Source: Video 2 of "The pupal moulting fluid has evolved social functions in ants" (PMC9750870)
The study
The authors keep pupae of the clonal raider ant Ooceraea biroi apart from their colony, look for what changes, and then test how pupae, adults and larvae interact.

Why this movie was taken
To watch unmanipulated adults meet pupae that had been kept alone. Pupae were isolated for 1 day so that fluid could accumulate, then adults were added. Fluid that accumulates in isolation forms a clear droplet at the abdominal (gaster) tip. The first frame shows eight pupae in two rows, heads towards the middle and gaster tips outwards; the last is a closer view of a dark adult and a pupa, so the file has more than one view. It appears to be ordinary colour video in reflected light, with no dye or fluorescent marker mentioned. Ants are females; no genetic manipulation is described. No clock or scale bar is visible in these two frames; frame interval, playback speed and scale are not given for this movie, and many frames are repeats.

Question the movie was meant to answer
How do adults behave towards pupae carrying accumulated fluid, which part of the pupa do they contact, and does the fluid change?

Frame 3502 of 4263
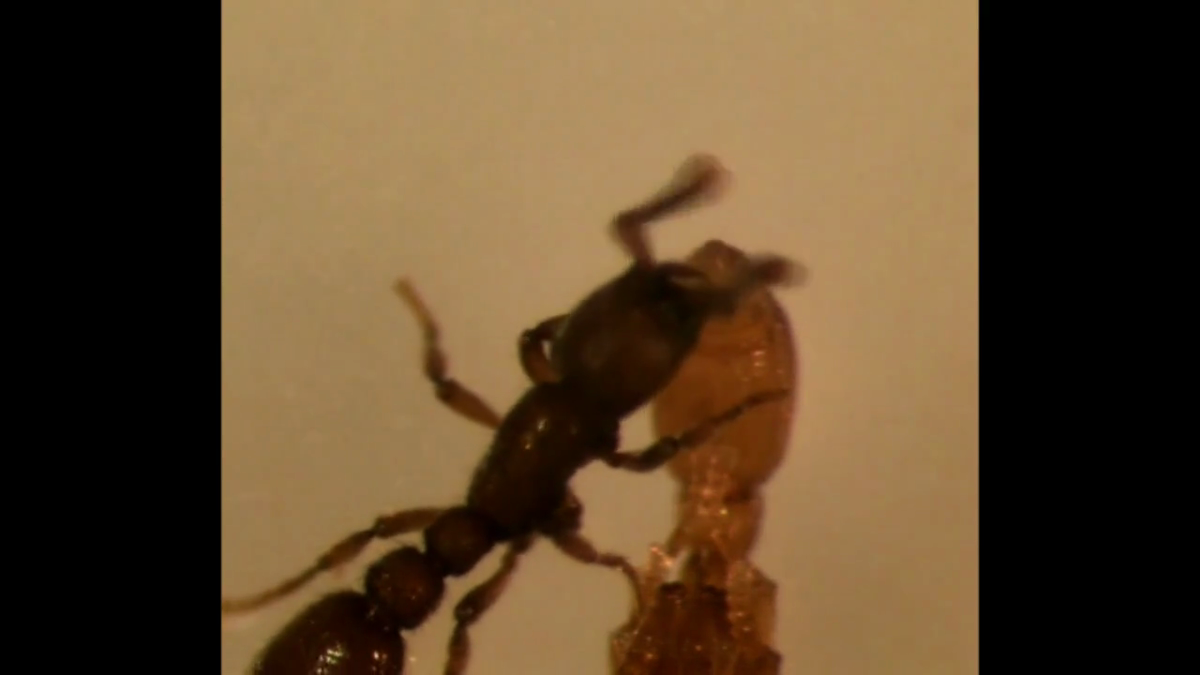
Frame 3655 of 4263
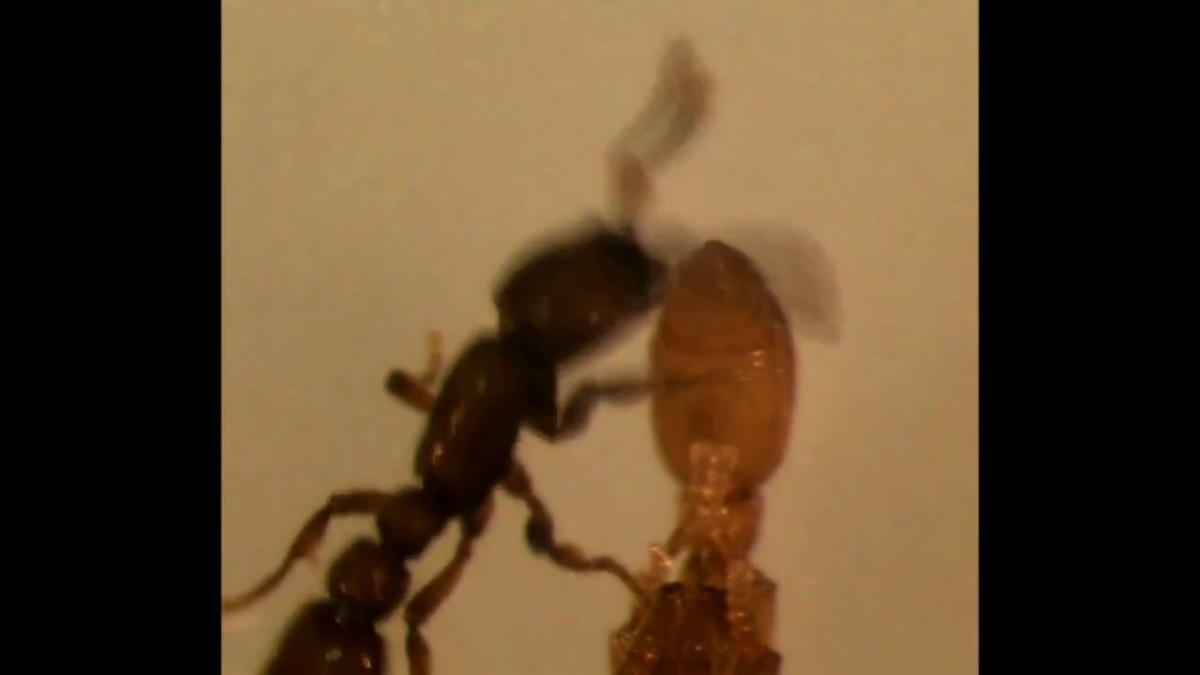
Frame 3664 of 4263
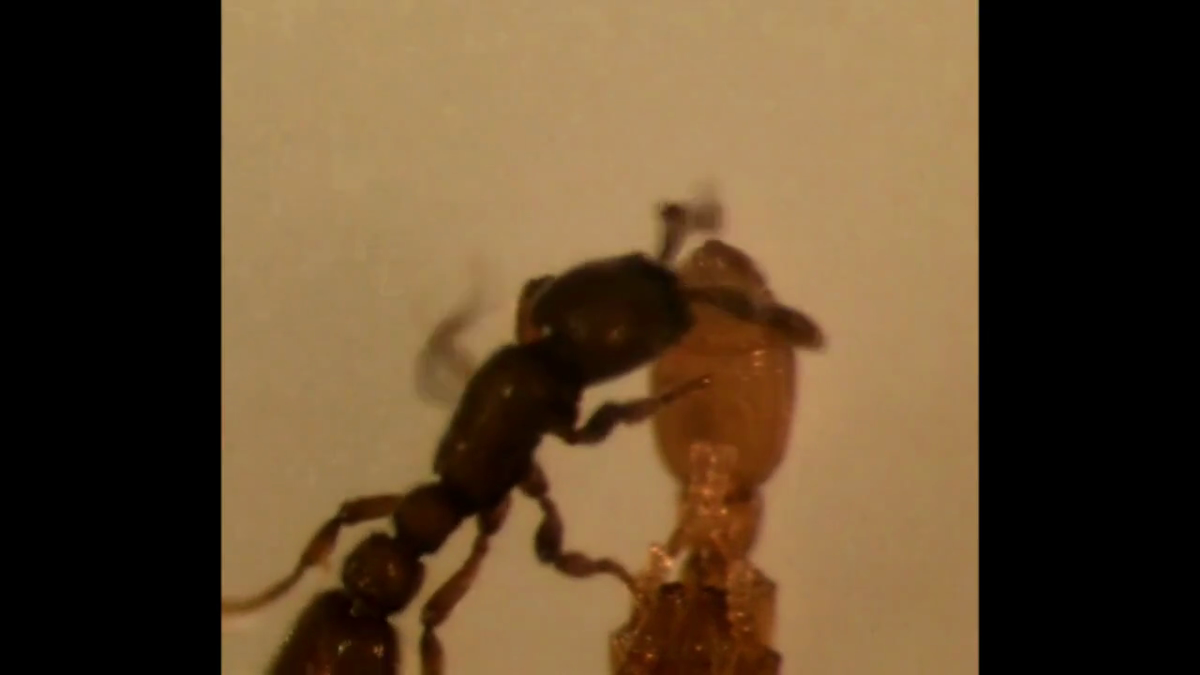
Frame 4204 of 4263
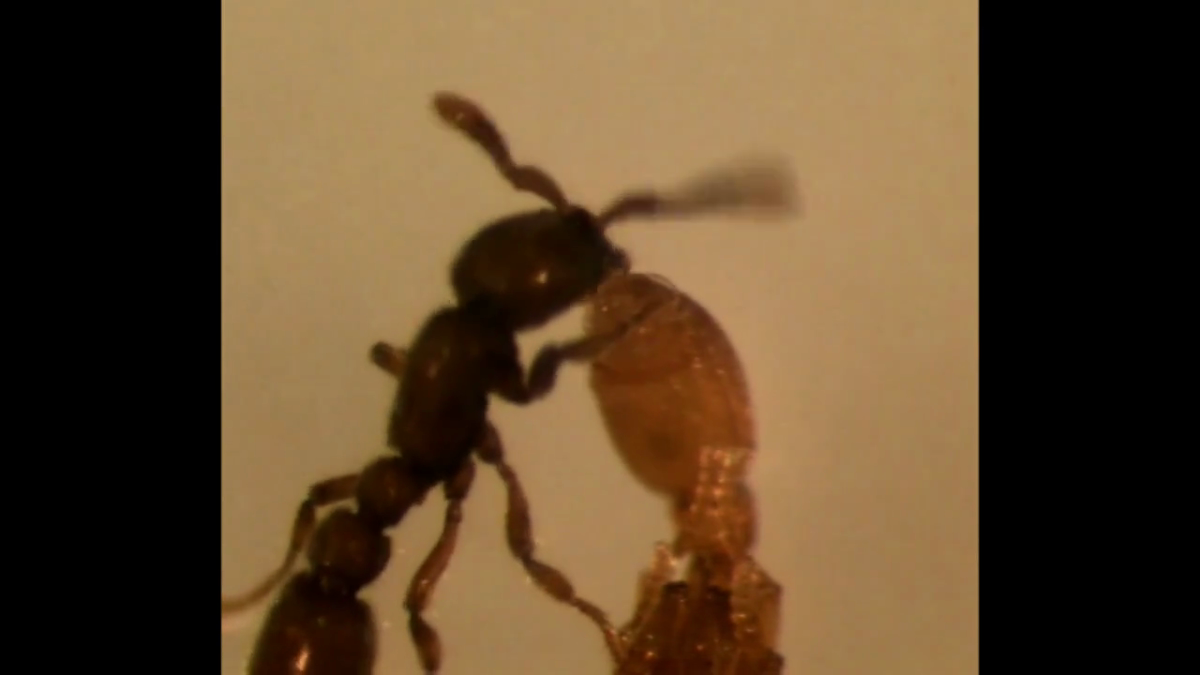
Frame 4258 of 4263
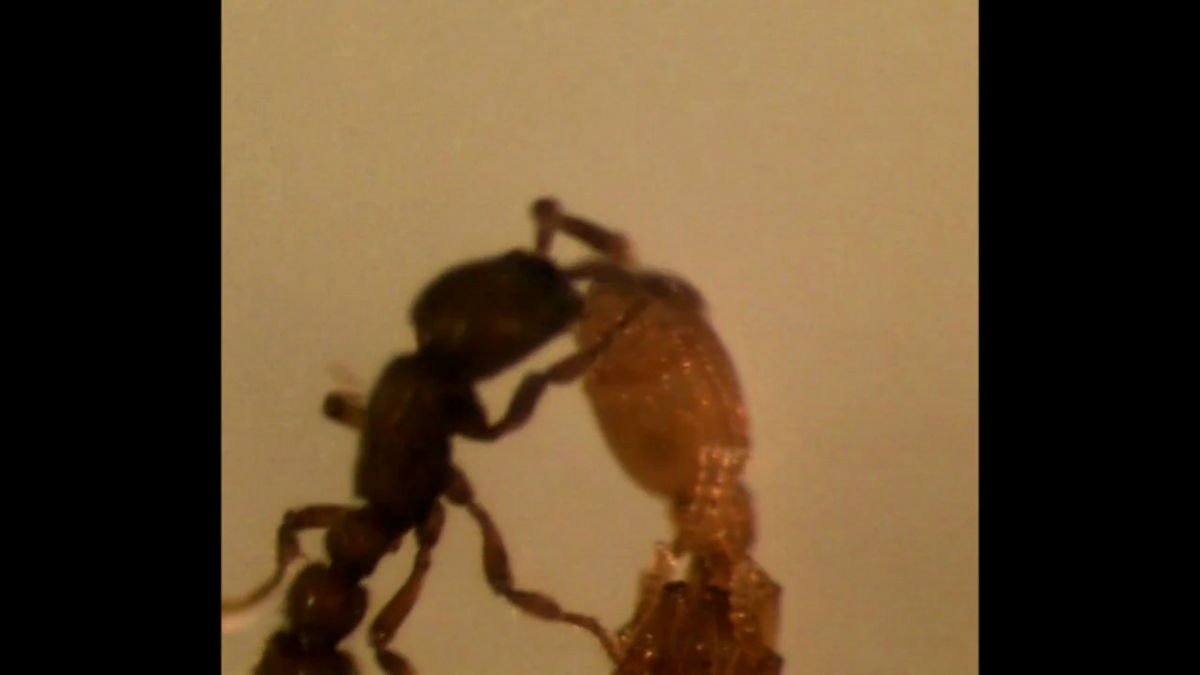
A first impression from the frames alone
Adult bends a drained pupa's gaster and holds it bent: possible milking for more fluid. Seen: at frame 3664 the gaster is in line with the thorax and its tip is bare. By 3771 the gaster is bent toward the adult by roughly 40 degrees at the waist, while the pupal thorax stays put. It is still bent at 3893, 4014, 4136, 4204 and 4258, although earlier notes record a partial rebound when her foreleg lost its hook. She held the same pupa without bending it while the bead was draining (3041-3406), so strong handling begins after the visible fluid has gone. Inference: she may be squeezing or angling the gaster to draw out fluid trapped under the loose pupal cuticle. Bending could instead be a by-product of a better grip for licking. The background does not mention manipulation of the pupa.

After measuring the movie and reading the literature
Adult ant bends a licked-dry pupa's abdomen
In one filmed encounter, after the fluid bead on a pupa had gone, an adult raider ant pulled the pupa's abdomen about 35 degrees towards herself and held it there with her mouth at or near the tip; whether this draws out more fluid could not be tested.

What could not be tested comes first. Milking requires that bending releases fluid, and that bending follows depletion across many encounters. Neither test can be run on these files: a film of fluid taken straight into the mouth is invisible, and only one complete sequence was filmed.

The bend itself is real, in 1 of 3 closely filmed pupae. In the third close-up the gaster points straight up while the adult works at the bead, its angle near -2 to -4 degrees. The clear dome at 2865-2945 is gone by 3545-3641. She lifts her head away, returns, re-hooks her near foreleg, and between about 3697 and 3729 the gaster swings to 38 degrees, settling at 35 and drifting to 31. The pupal thorax moves no more than 0.3 px and no view change falls inside the event. When the foreleg lets go near 4153 the angle drops to about 15, then she pulls it over again.

Extended Data Fig. 1 makes milking physically reasonable: fluid lies under the pupal case and leaves by an opening at the tip. The order of events also fits. Against it, magnified frames show no bead forming and the bent gaster is almost motionless rather than pumped. A slow rise in pixel change at the tip is confounded by small movements and decides nothing. Pupa 2's bare tip was contacted without a clear bend, although her head hides part of it. Pupa 1 was left once drained.

A by-product of grip is my best reading, at about 65%. The angle follows the foreleg hook and her backward posture. In Video 5, one already drained pupa is bent by roughly 20 degrees, read by eye, while an adult stands alongside, and is nearly straight when her head lies beyond it. But two observations go against a simple version: the same hook held pupa 3 without bending it at 3017-3449, and legs lie over the Video 5 gaster at 961 and 1009 with little bend. Hooking alone is therefore not enough; the pull matters, and why she pulls is unknown. Trying to carry a fixed pupa would look similar.

The source paper, the nearest one I opened, reports attraction, mouth contact and consumption, and the passages I searched do not mention bending. Four literature searches found no account. What is left as new is a single measured posture of uncertain purpose, in one adult and one pupa, with one weaker case elsewhere. Scoring gaster angle before and after depletion in untethered pupae, and bending wiped pupae while collecting fluid, would decide it.

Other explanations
(1) Milking, drawing out or angling residual fluid (about 15%). Tests needed: a seepage measure validated on a visible bead, fluid yield from bent versus unbent wiped pupae, and many encounters scored before and after depletion. None could be run on these files. For: order of events in 1 of 1 complete sequences (held unbent while the bead was present, bent after); mouth at or near the tip; fluid space and tip opening in Extended Data Fig. 1. Against: 1 of the 2 pupae whose bare tip was contacted for long shows no clear bend (pupa 2, 2425-2560; the adult's head masks part of it); no bead at the tip in magnified frames; no pulsing at 8-frame sampling. Fluid taken straight into the mouth would be invisible. (2) Attempt to lift or carry a fixed pupa (about 12%). For: a pull on a free end would bend the waist. Against: she stays nearly still for hundreds of frames. (3) Active flexion by the developing adult inside, or other causes (about 8%). For: return on release was incomplete (about 15 deg, not 0), although she was still in contact. Against: the bend is towards the adult and follows her leg. (4) Camera motion or splice: excluded.

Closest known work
Nearest paper opened: PMC9750870, the source. Same: same species and movie; adults touch pupae with their mouthparts and drink fluid from the gaster tip. Left as new: only the description and angle of one sustained gaster bend after the bead had gone. PMC13094243 (not opened, seen): pupae improve brood survival in pharaoh ants; its search opening does not mention handling. PMC5153251 (not opened): oral fluid exchange in ants, not pupae. Four searches found no report of gaster bending. Larval haemolymph feeding in other ants is a lead from memory; a check did not find an open paper on it.

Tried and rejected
Principal-axis angle alone: jumps when antennae or head cover the gaster, so the waist-to-centroid angle was the main measure. Gaster area and length as a squeeze measure: rejected, as leg and head occlusion and a fixed crop line change the mask. Pixel change at the tip during the hold: rises from about 2 to 9 grey levels between 3881 and 4089 while background change is 1.6-3.2; the rise could be compatible with seepage, but the gaster also shifts 0.3-0.4 px and the adult's head and leg lie in the window, and the measure was not validated on a known bead. It counts neither way. Pupa 1 and 2 angles during contact are distorted by the adult's body (pupa 1 reads -15 to -40, pupa 2 reads from -47 to +34 when covered), so a small bend of either cannot be ruled out from the numbers; unobstructed values for pupa 1 are -7 before and about -5 after. Video 5 angles were read by eye from gridded images and carry several degrees of error; 925 is too masked to use.

